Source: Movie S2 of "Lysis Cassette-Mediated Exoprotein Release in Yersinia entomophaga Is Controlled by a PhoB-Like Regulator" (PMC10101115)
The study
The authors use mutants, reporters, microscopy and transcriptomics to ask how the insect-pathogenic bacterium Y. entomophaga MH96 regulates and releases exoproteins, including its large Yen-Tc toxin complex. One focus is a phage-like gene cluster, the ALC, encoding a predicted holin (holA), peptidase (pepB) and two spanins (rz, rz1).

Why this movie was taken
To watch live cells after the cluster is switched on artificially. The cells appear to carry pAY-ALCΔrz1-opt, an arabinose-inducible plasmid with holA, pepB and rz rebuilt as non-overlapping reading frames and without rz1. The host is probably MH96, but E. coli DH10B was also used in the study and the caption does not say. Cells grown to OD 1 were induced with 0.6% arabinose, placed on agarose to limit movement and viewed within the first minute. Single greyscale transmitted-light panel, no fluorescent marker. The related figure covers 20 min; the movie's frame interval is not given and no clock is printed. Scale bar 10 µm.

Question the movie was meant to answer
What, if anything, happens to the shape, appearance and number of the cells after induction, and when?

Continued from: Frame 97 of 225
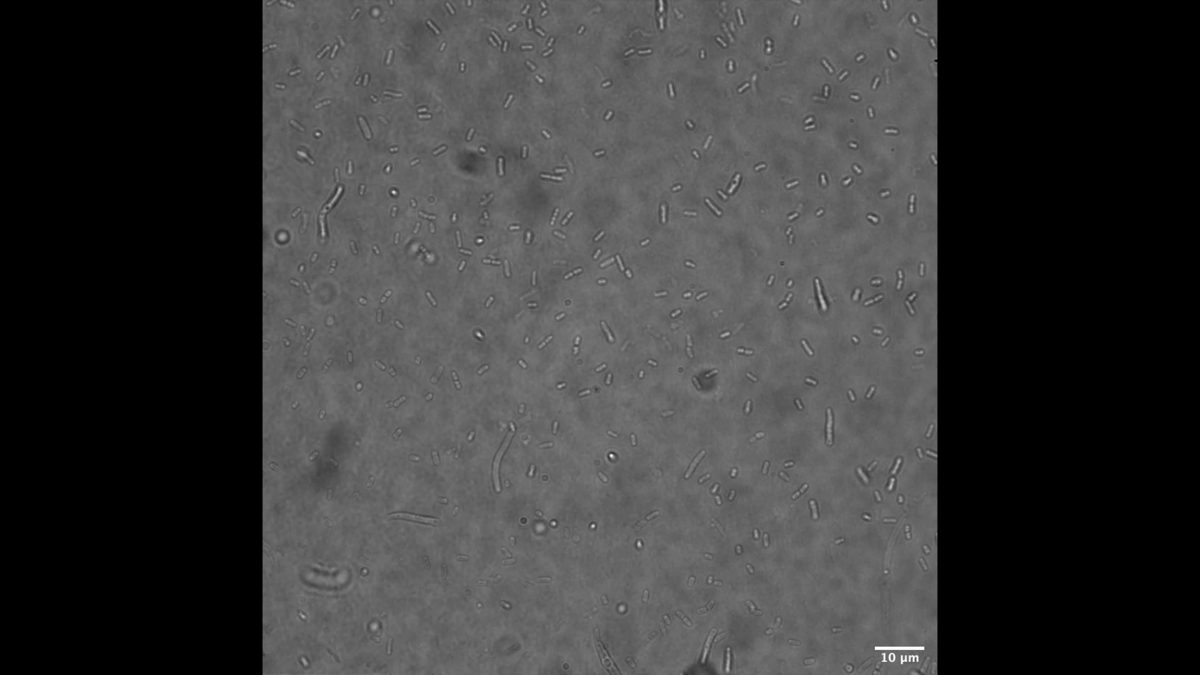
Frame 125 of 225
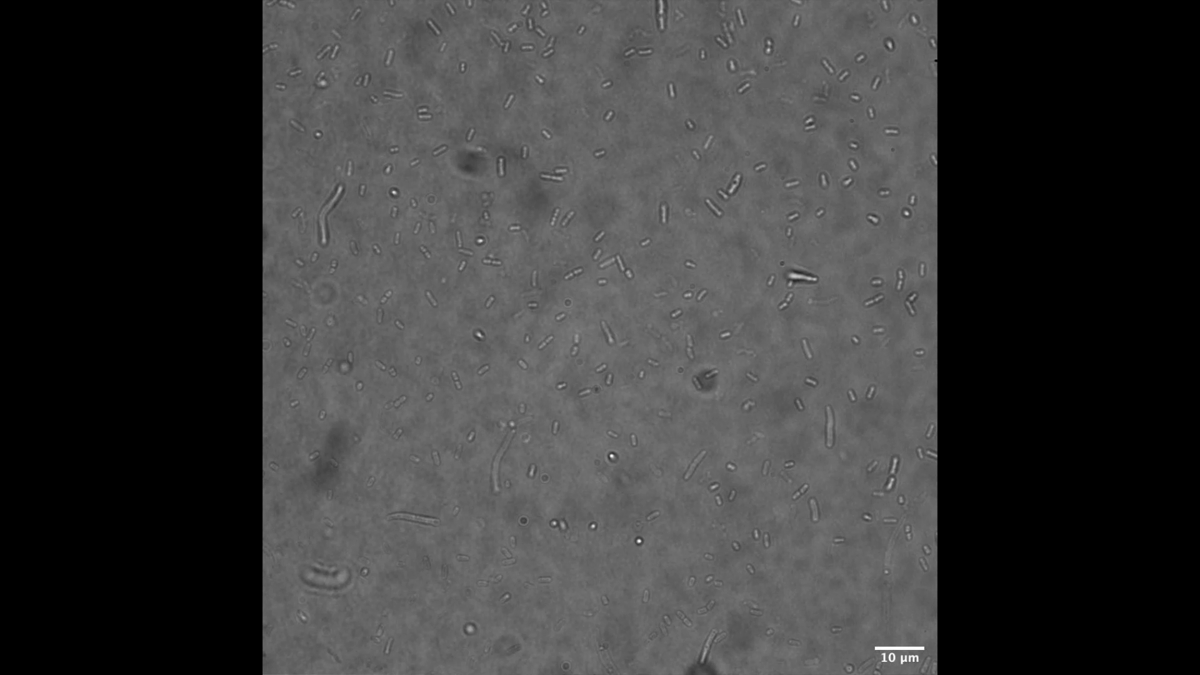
Loss of dense contents is spreading, with about 30 more settled cells affected. A thick rod about 5 µm long, sharp at first, pales abruptly early in the interval, leaving a faint outline, while adjacent rods stay crisp. The large curved filament also loses much of its contrast but keeps its length and curvature, so long cells fail too. By frame 125 about a quarter of the settled positions followed from the start have paled or been vacated.

Wall failure is now visible more directly. A rod right of the upper centre buds a small bleb from its side at about frame 102; as the rod pales, the bleb grows into a pale round body beside the shrinking remnant. Turgor pushing membrane through a hole in the wall would do this, and a surviving outer membrane could hold it, as expected when spanins cannot finish lysis. PepB could make the hole, but its action is not seen. Other remnants are only thin and wavy, as if an emptied envelope had lost stiffness.

The bulge proposed earlier near the edge was probably overlap: it is soon gone, exposing an ordinary rod that later fades. Several other cells vanish without a remnant, through detachment or complete lysis. The tethered long cell swings sharply late on, still refractive, and the kinked filament and many rods remain intact.

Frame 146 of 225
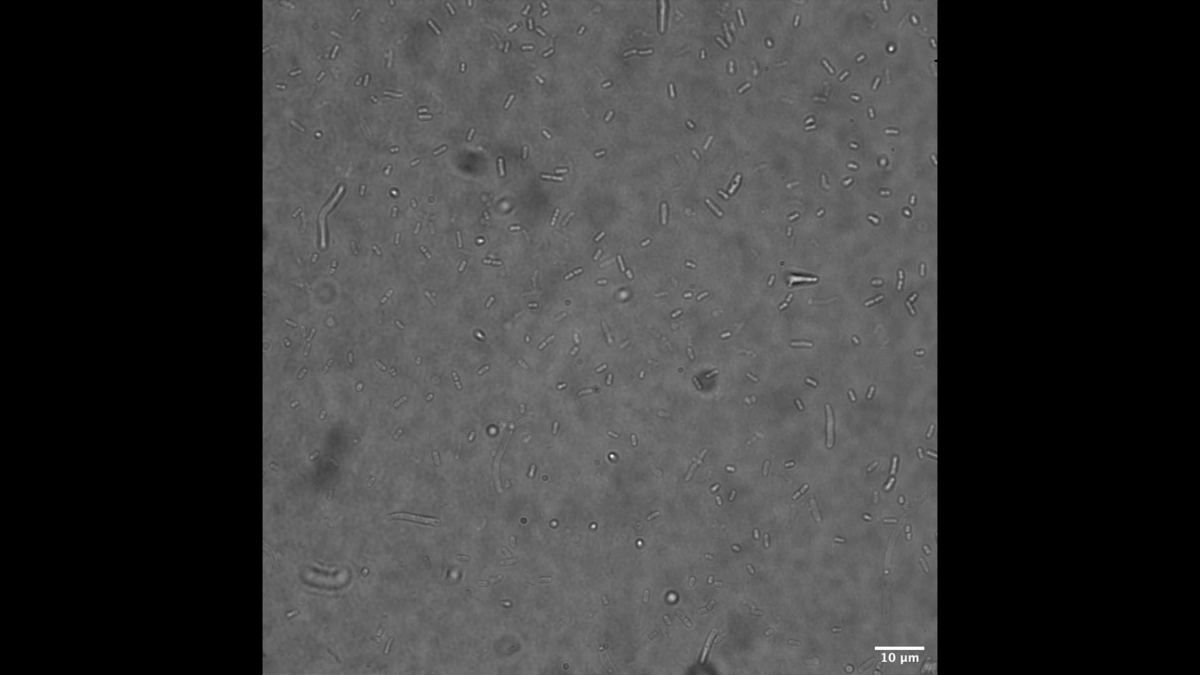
Envelope failure continues cell by cell, and several cells now bleb from the side. A long, smooth rod below the centre develops a small protrusion at midcell from about frame 140, visible on both sides by the end as the cell pales, so a passing cell is unlikely. A thick rod farther right puts out a bleb from about frame 137 as it empties, and a short rod at the left buds one at about frame 142. Turgor probably pushes membrane through a locally weakened wall; PepB could cut there, but its action is not visible. In lambda, deformation usually starts at the poles [PMC10865782], so the side blebs suggest that wall weakness is placed differently here.

Other cells simply empty. One rod of a V-shaped pair pales early while its partner stays crisp, and a tapered rod near the centre pales only at the end, so triggering remains asynchronous. Most faint outlines are elongated, but one rod right of centre folds into two small round bodies by about frame 141 that stay in place. Rounding therefore does occur in some settled cells, while newly arrived round bodies are probably drifting cells.

A rod to the right pivots by roughly a right angle yet stays refractive, so it is loosely attached and not lysed. The kinked filament also holds.

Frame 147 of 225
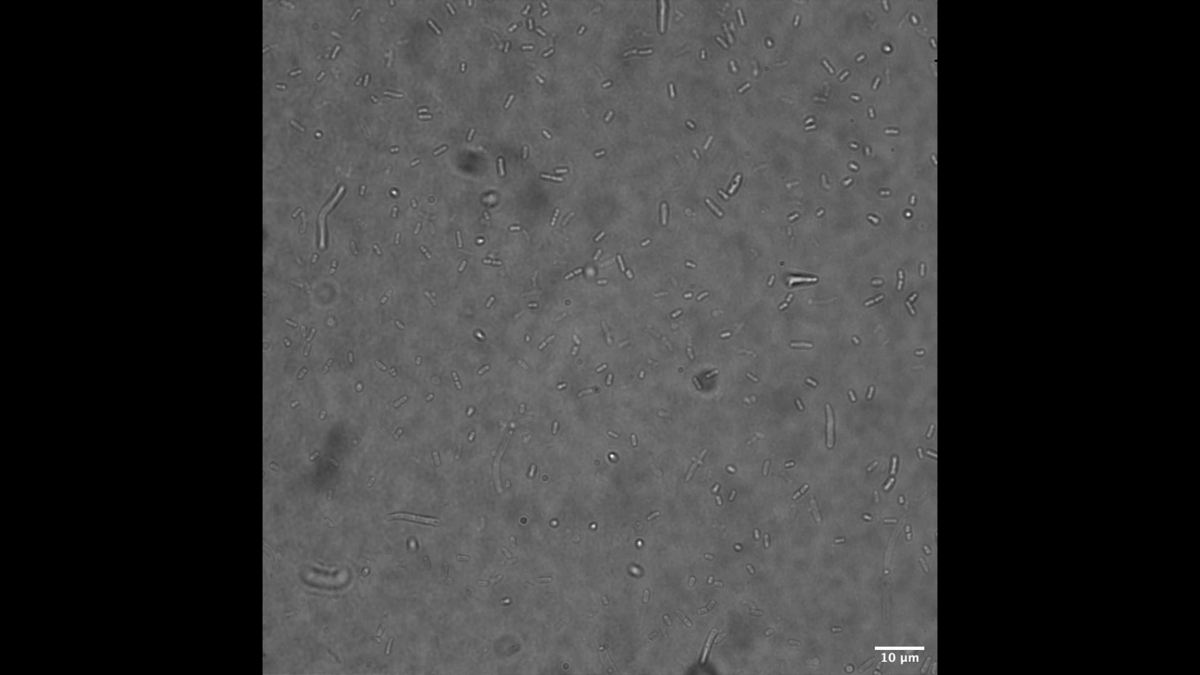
Envelope failure now appears in one half of a constricted pair. Left of centre, the upper half loses its dense contents in this single step and leaves a faint outline in line with its partner, while the lower half stays crisp. A focus shift is unlikely to affect only one of two touching halves. Their cytoplasms were probably already separated by a closed septum, so each could reach its own holin trigger despite shared ancestry. The loss is abrupt, as expected of holin triggering, although the movie cannot identify HolA or PepB as the cause.

At least three other short rods pale in the same step: one near the lower left edge, one near the upper left and one in the right half, each leaving only a faint outline or spot. Most other settled cells, including the kinked filament, hold their contrast, so several failures in one step do not mean that the population is synchronised.

One settled cell near the right edge turns round and bright; it may have tipped upright, so it is not yet evidence of rounding. Flow carries defocused free bodies the same way by about 3–10 µm, so their shifts are transport.

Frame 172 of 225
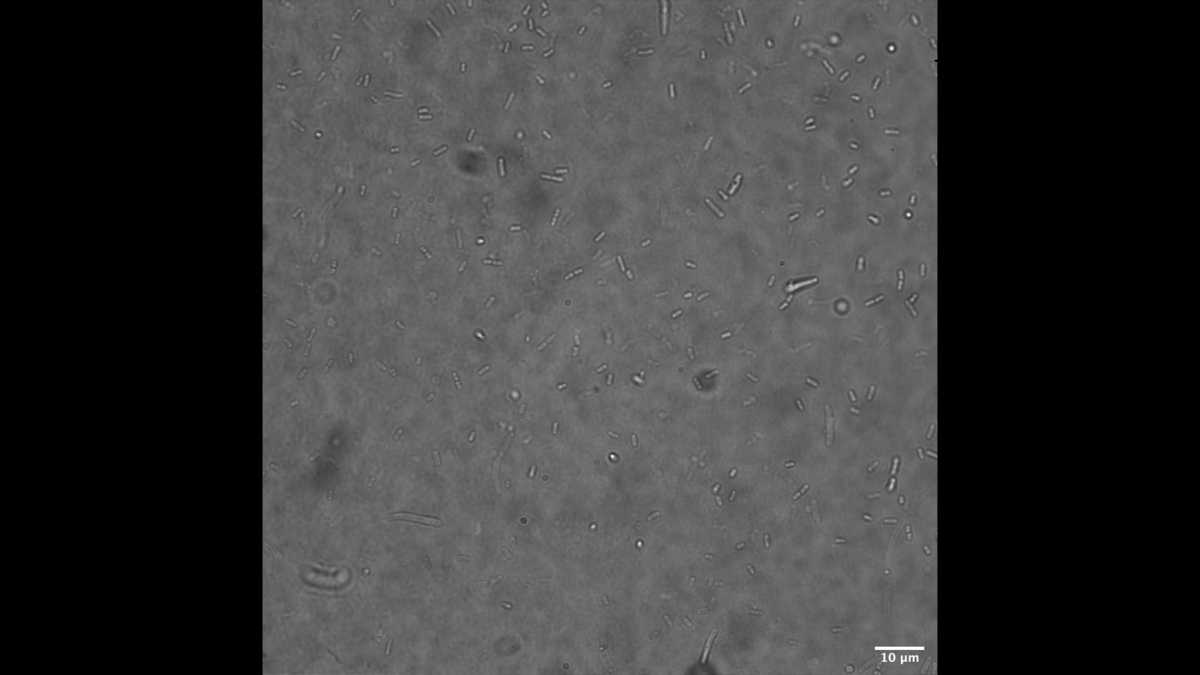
Envelope failure is now reaching the longest cells, including some that had held out. The kinked filament loses its dense contents early in the interval, over about frames 149–153, and its faint ghost keeps the kinked course. The thick rod near the upper centre pales at about the same time, within two frames. The rod right of centre first bends or tilts, then is left as a faint, oblique outline, as if its emptied envelope had lost stiffness.

The long, slightly curved cell farther down stays refractive until about frame 162, then pales with an irregular, widened midcell. This resembles the earlier midcell protrusion and suggests local wall weakening, possibly by PepB. One member of an end-to-end pair near the top also empties while its partner stays crisp, again showing that touching cells trigger separately.

Some emptied cells now end as small pale spheres. A short rod near the centre, pale since about frame 95, contracts to a round body by about frame 156 and keeps that form; a rod near the right edge empties and leaves a round body at one end; the bleb beside the thick rod in the right half enlarges. This is the outcome expected where the wall is cut but the outer membrane survives, although most ghosts remain elongated.

The thick rod's ghost becomes almost undetectable, so remnants can degrade, and cells missing without a remnant may have lysed. Many short rods, the lower-left filament and the swinging tethered cell remain refractive.

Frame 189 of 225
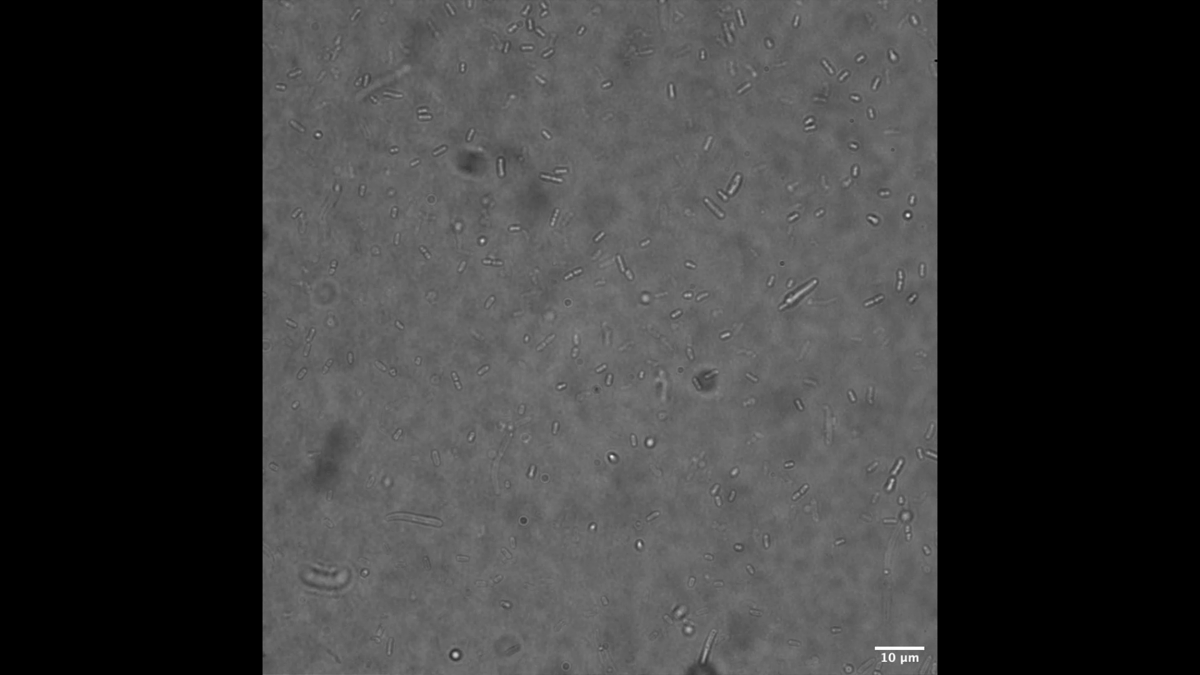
The settled cells keep emptying one at a time, and older ghosts are now wearing away. The thick rod at the upper edge loses its dense contents early in the interval, leaving a barely visible outline. A short rod right of centre pales only near the end, while most close neighbours stay crisp. This spread suits individual holin triggering, though uneven plasmid expression would also stagger it.

A short rod at the left, already pale, contracts in place into a small, thin-rimmed round body over about frames 171–189, another sign that some emptied cells lose their rod-shaping wall but keep a bounding membrane. The ghost with the widened midcell becomes fainter and more ragged, and the large curved filament's remnant loses part of its length, so the surviving envelope is not permanent. PepB might weaken the wall, but flow could also shear it apart. An irregular, pale body that flow carries about 75 µm while changing shape may be a detached ghost.

One bright round body near the upper right tips into a teardrop, supporting an upright rod over a sphere. The tethered long cell settles flat, still refractive. One arm of a V-shaped pair at the right leaves no remnant, so detachment or complete lysis remains possible.

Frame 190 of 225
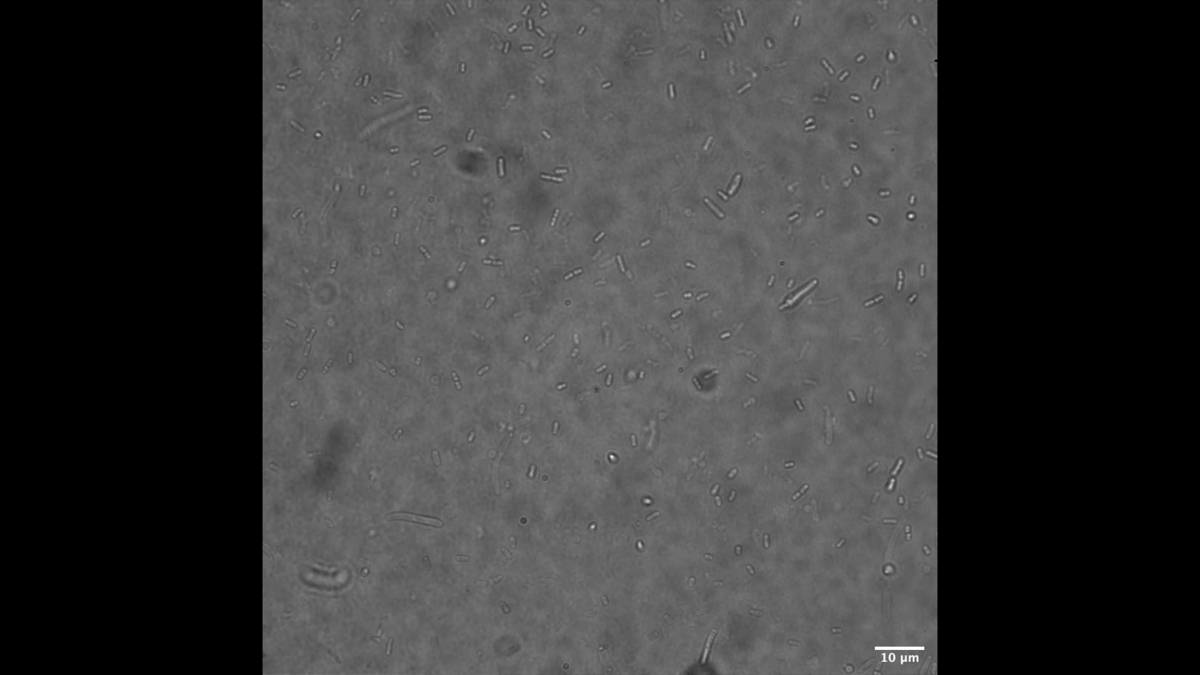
Cells are still emptying individually. In an end-to-end pair near the centre, the lower member loses most of its refractive contrast in this single step, while the upper one stays crisp. This repeats the pattern of touching cells failing separately, as expected if their cytoplasms are already divided and each reaches its own holin trigger; HolA's role remains inferred. Most other settled rods hold.

The pale ghost filament toward the lower right gains a bright, round body at its midpoint, where only a small bright spot lay before. This could be membrane bulging through a weakened wall, but a similar round body leaves the filament's upper end, and other free bodies shift the same way by about 8–12 µm, so flow probably carried it there.

A ragged, pale body left of centre also shifts about 10 µm with the flow, probably a detached ghost that still holds together. Several short rods pivot in place without fading, so they are loosely attached and intact.

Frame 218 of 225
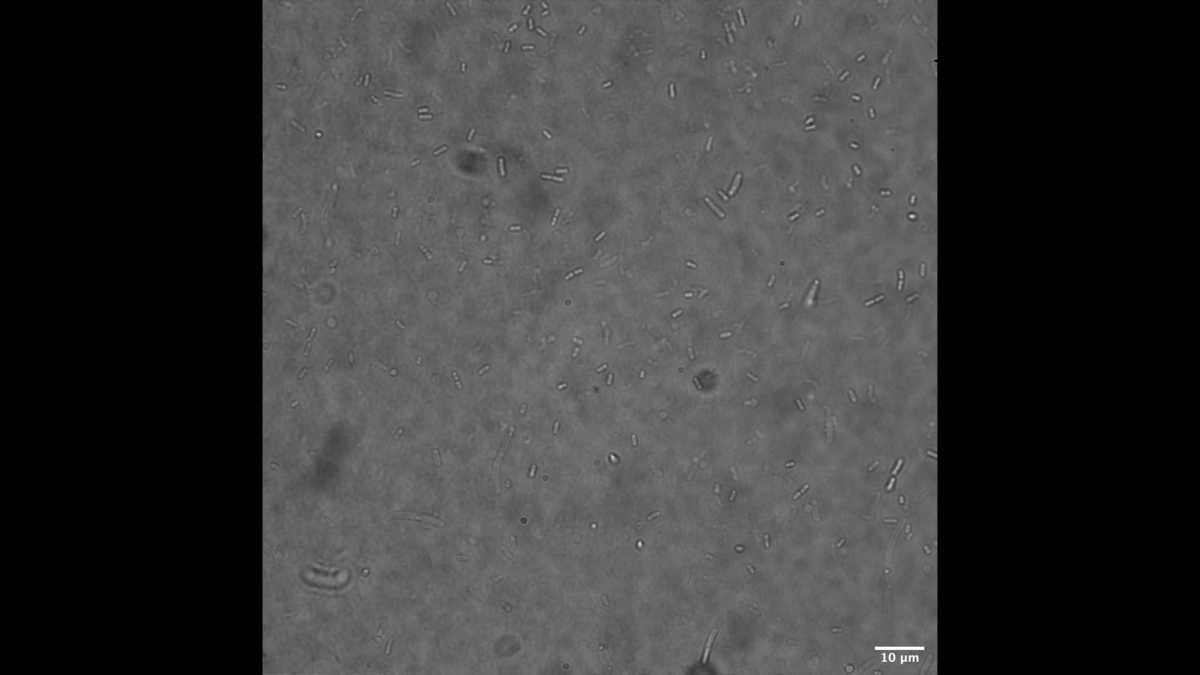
The settled cells go on emptying one at a time, and another late filament has now failed. The lower-left filament, refractive through all earlier intervals, pales from about frame 193 but keeps its gentle curve. As it pales it puts out small side blebs from about frame 198, so its wall probably opens at several points. A rod near the centre stays sharp until late, then becomes a faint outline within a few frames. In a touching pair left of centre, one half pales while the other stays crisp. This fits separate holin triggering, although uneven plasmid expression could also stagger it.

The tethered long cell probably fails too. A bright swelling appears along it at about frames 205–209, and by frame 212 it has lost most of its contrast and stays pale as it swings; its tilt makes this less certain than in a flat cell. A remnant at the left now carries a small pale sphere, and a pale pair left of centre shortens into rounded bodies, so rounding continues in a minority of ghosts.

The upright teardrop-shaped cell near the upper right becomes a faint, elongated outline, so it was a rod that later emptied, not a sphere. Several short rods leave little or no remnant, through complete lysis or detachment. The bright body on the lower-right ghost is gone while the ghost persists, confirming a passing cell. Many short rods stay refractive, so lysis remains incomplete.

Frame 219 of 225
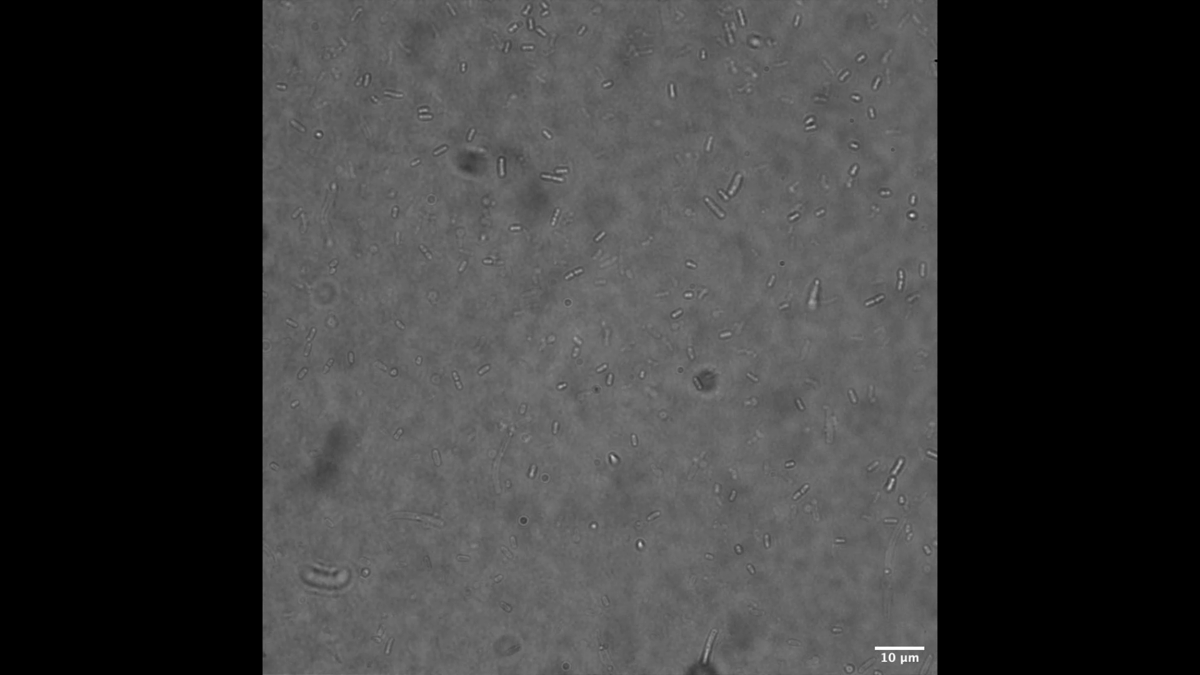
One more settled cell is emptying, while the rest of the population holds. A short rod near the right edge, below a constricted pair, loses most of its refractive contrast in this single step and leaves a faint, slightly curved outline in the same place. The pair and the other close neighbours stay crisp, so a local loss of dense cytoplasm is likelier than a focus shift, although one frame cannot show that it lasts. A rod near the upper edge also begins to dim. The abruptness again suits holin triggering in an individual cell, with HolA's role still inferred. The outline stays elongated, so some envelope probably survives.

Other changes are mechanical. A short rod near the upper right swings across its long axis without fading, while the pale remnant at its lower end stays put, and two short rods toward the lower right also pivot intact. Loose attachment and flow explain this better than wall failure. The tethered long cell swings slightly and stays pale. Older ghosts, including the small round ones, show no clear further breakdown.

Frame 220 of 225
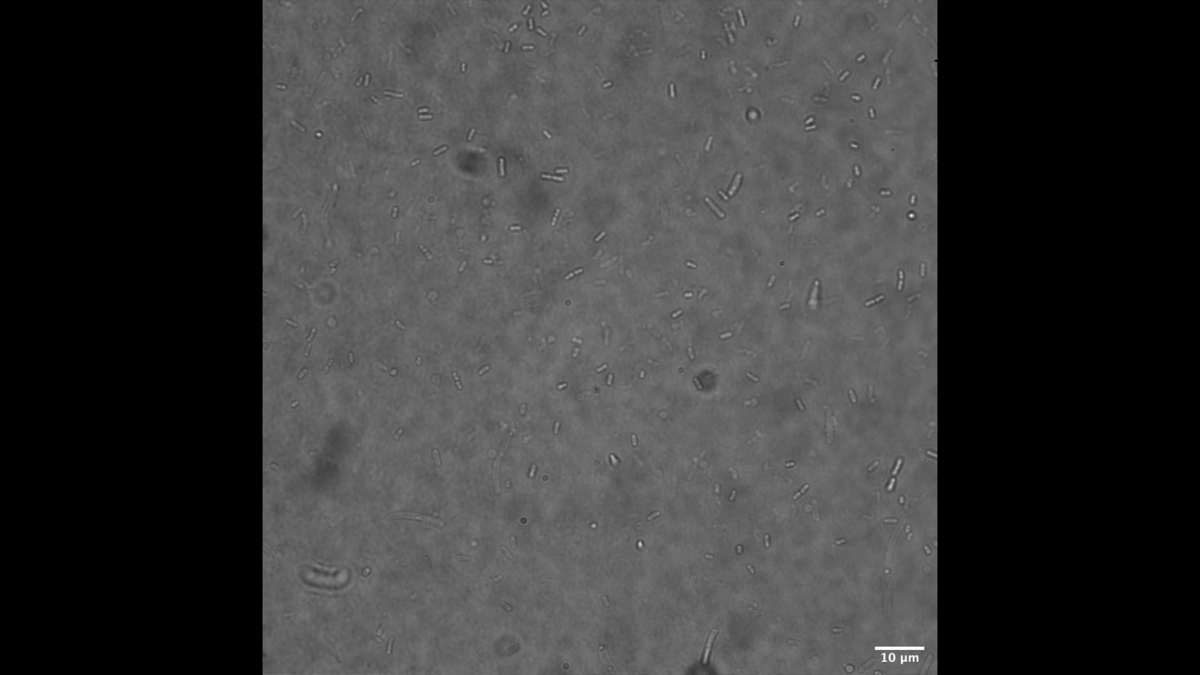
The rod near the upper edge that had begun to dim now empties, leaving a thin outline, while most other settled cells hold. The short rod near the right edge that lost contrast in the previous step stays pale in the same place, and the constricted pair above it and the pair beside it remain crisp. That persistence strengthens loss of dense cytoplasm over a passing focus change, with enough envelope left to keep both outlines elongated. The mixed state of intact rods and ghosts otherwise continues.

The other visible changes are mechanical. The short rod near the upper right swings back across its long axis beside its stationary pale remnant, still refractive, so it is loosely attached and intact. Near the lower left, a round body beside a large blurred cell now appears as a short rod, most simply an upright cell tipping over and another reason not to read bright round profiles as spheres. A round free body near the top probably shifts about 15 µm with the flow. The tethered long cell stays pale, and older ghosts show no clear further breakdown.

